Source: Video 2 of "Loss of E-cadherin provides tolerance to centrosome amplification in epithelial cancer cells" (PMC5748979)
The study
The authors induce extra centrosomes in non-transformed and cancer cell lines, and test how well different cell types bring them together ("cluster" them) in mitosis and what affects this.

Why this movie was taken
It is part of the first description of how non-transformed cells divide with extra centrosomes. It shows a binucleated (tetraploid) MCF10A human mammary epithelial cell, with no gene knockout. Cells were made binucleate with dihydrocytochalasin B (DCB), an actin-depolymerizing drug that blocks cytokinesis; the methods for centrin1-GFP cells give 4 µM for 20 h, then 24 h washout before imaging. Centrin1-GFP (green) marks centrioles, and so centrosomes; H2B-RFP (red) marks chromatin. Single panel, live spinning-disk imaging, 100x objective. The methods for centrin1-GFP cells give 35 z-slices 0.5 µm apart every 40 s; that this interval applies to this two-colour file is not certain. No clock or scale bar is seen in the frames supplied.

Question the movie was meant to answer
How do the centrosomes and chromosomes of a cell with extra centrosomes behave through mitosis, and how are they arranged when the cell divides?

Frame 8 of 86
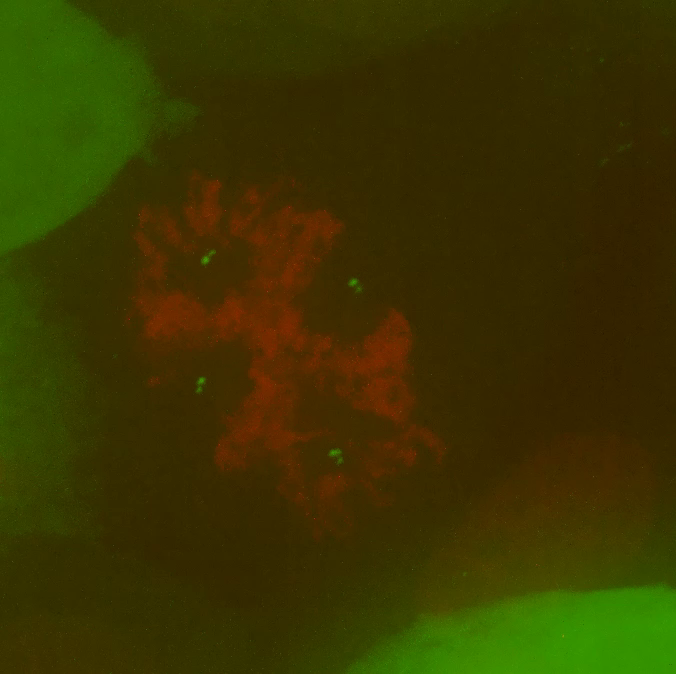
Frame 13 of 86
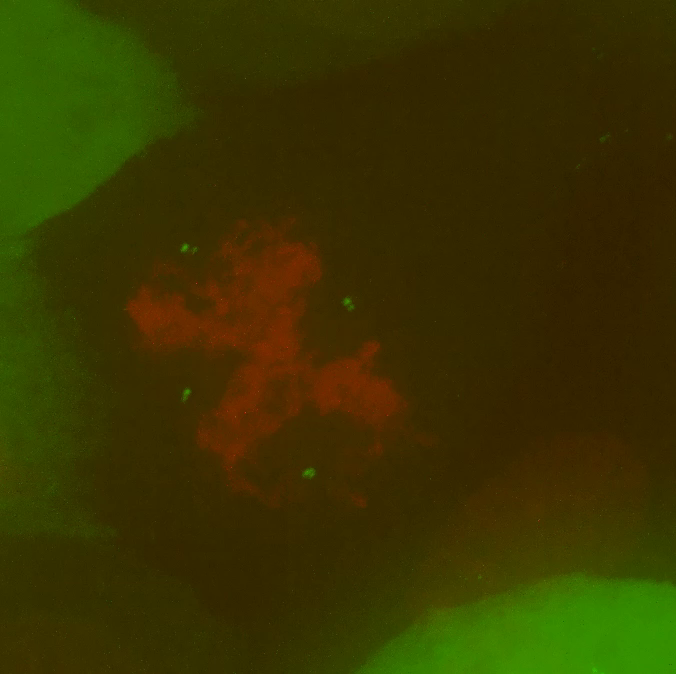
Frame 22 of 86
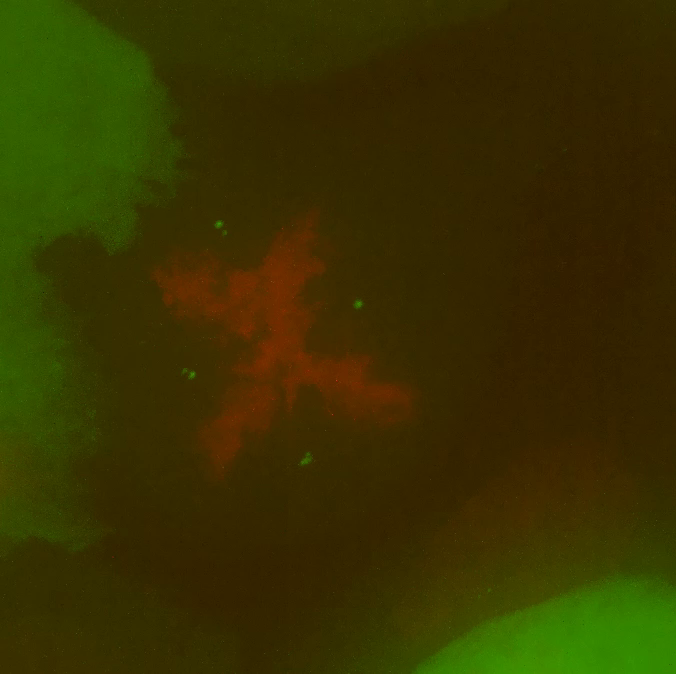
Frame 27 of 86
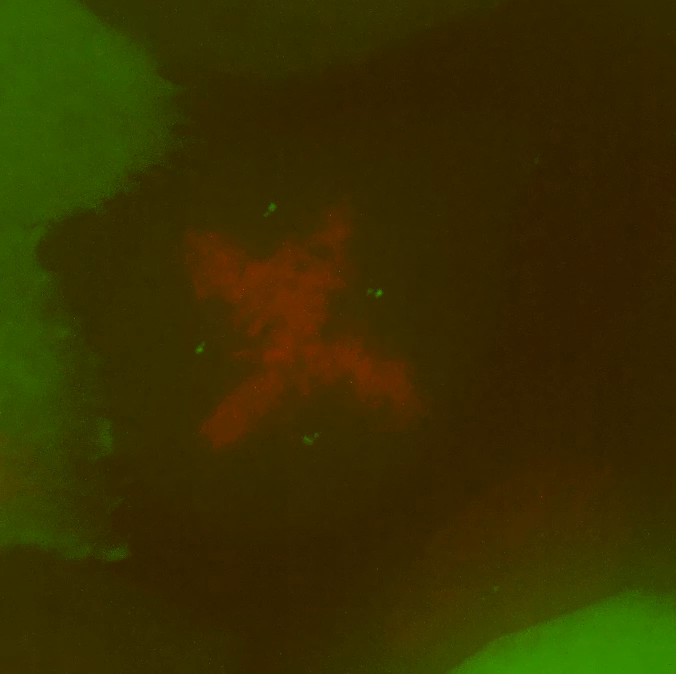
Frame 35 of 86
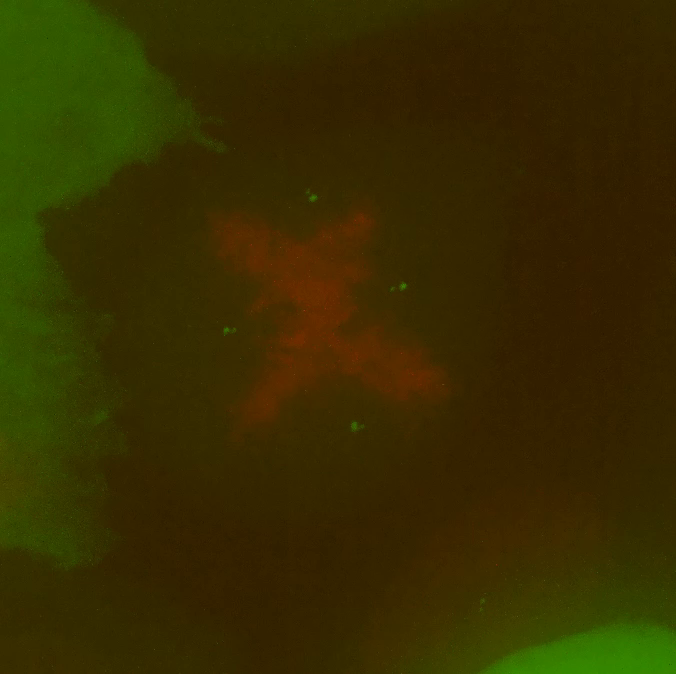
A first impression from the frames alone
Centriole pairs swing through most of a turn during congression, then hold their orientation. Each pole shows a brighter and a dimmer centrin1-GFP spot. Using the brighter spot as reference, the dimmer one at the first rosette-leaving pole points in turn sideways, toward the plate, to the other side and finally outward (frames 8–39), roughly 300 degrees in small successive steps. At the cleft pole nearest the flat neighbours it goes around by roughly 270 degrees in the same sense and period. Both then stay nearly fixed to frame 57. The opposite long-diagonal pole seems to turn the same way by a smaller amount, later. The other cleft pole passes through an end-on view and then turns the opposite way. The array turns only about 30 degrees, so the pairs seem to revolve inside their poles. Inference: unbalanced microtubule forces may torque the centrosome until attachments become symmetric. The final orientations differ (one dim spot faces outward, one inward), so mother or daughter identity does not obviously set the stop.

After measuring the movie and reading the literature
Centriole pairs turn within the spindle poles
In two dividing cells with extra centrosomes, one with four spindle poles and one with two, several centriole pairs slowly turned by half to three-quarters of a turn in the image plane while the spindle itself turned far less, but random wandering with a few minutes' memory could also do this.

What cannot be tested comes first. The movies have no microtubule or mother-centriole marker, are projections, and include no cell with the normal two centrosomes. The cause of the turning is therefore untested, and so is whether it happens in ordinary cells.

The first reader nevertheless saw something real. Each pole carries a bright and a dim centrin spot. At the top-left and left poles this doublet turns 292 and 285 degrees clockwise in frames 9-39, still 262 and 254 after subtracting the turning of the four-pole array. Brightness ratios and small steps rule out swaps. Two claims needed correction. The bottom pole turns about 220 degrees, though its angles are the least certain, and the right pole turns 184 degrees the opposite way. And only two of four poles 'then hold'; the others turn until about frame 59, when chromatids part.

The telling comparison is Video 1, a cell of the same kind that divides in two. Two of its four doublets turn, by 201 degrees anticlockwise and 181 clockwise, although these centrosomes join the same pole; the other two are not beyond chance. In all, 5 of 7 testable doublets in two cells turn more steadily than independent random steps would. Turning is thus not peculiar to the cross-shaped spindle. Videos 3-6 could not be measured.

How far does this go? If random turning is allowed a memory of about 2.7 minutes, the evidence weakens (p 0.006-0.03 for those five); at 5.3 minutes most doublets no longer stand out (p 0.03-0.17). A steady direction is therefore possible, not proved. I think the centrosome reorients as a body under uneven microtubule forces that set no preferred axis, at about even odds; the alternative of a daughter moving around its mother remains open. The idea that balanced attachments stop the turning is not supported: poles of one array stop at different times, face different ways, and turning shows no consistent relation to pole speed.

The source paper tracks each centrosome as one spot and plots separations; Figs 1, 5, 6, S1 and S6 show no doublet angles. The nearest paper opened, on centriole pairs in delayed RPE1 mitosis, reports distances, not turning, in the passages read. New, as far as open abstracts reach, is the turning itself in two cells. The authors' z-stacks could give 3D vectors, and untreated cells the missing control.

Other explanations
1) Persistent random 3D reorientation (minutes of memory), without a chosen direction or stop. For: p of 0.04-0.17 with a 5.3 min memory in Video 2 and 0.03-0.12 for C and D, null results for A and B, mixed senses, unequal stops, R reversing. Against: 77-97% same-sign steps over 20 min at T, L, R. About 45% as the account of the apparent direction; compatible with microtubule forces as cause.
2) Daughter centriole moving around a mother that keeps its orientation. For: R's separation grows. Against: engaged pairs normally stay tightly associated through mitosis (PMC5474744). Not separable with centrin alone; 15%.
3) Projection of small tilts near end-on. Explains R f18-23, B f13-19, Video 1 A f23-27; not T, nor R f30-59 at about 9-11 px. Under 5% as full explanation.
4) Identity swap, noise, stage or cell rotation: against brightness ratios, small steps and array-subtracted angles. Under 2%.
5) After-effect of DCB: untestable, all movies use it.

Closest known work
Nearest opened: PMC5474744 (passages) follows centrin-2-GFP pairs live in mitotic RPE1 cells and reports distance and disengagement after mitotic delay; same kind of marker, but the passages give no doublet angle or turning. PMC5748979 (source; passages and figures): same movies, centrosome translation and separation only. PMC10959756 (2024 review on positioning centrioles; passages by search word): 'rotat' and 'torque' returned no passage about mitotic centrosomes turning. 
Abstract only: PMC5829501 (pulling forces on C. elegans PCM at mitotic exit), PMC7433902 (molecular asymmetry in fly neuroblasts), PMC8767211 (site of daughter assembly), PMC10488117 (gamma-tubulin and centrosome movement).
Left as new: measured turning of doublets inside the poles, larger than spindle turning, in these two cells. My 10 searches reach only titles and abstracts of open papers, so older EM or closed work may hold it.

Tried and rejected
Identity swap, noise and array turning. Two-Gaussian fit of pole B (elongated bright spot). Turning tied to pole speed: inconsistent. Common sense or final direction: none. First Video 1 statistics left out one collapsed fit each for C (f29) and D (f35) by hand and used alternate frames; replaced by a refit of all frames up to merging, with a fixed rule dropping projected length under 4.5 px. A and B of Video 1: not beyond chance. Videos 3-6: results discarded. Aside: the 0:14 multipolar still in Fig 1B looks later than the 0:28 one beside the movie; perhaps swapped labels, so only the last label was used for timing.

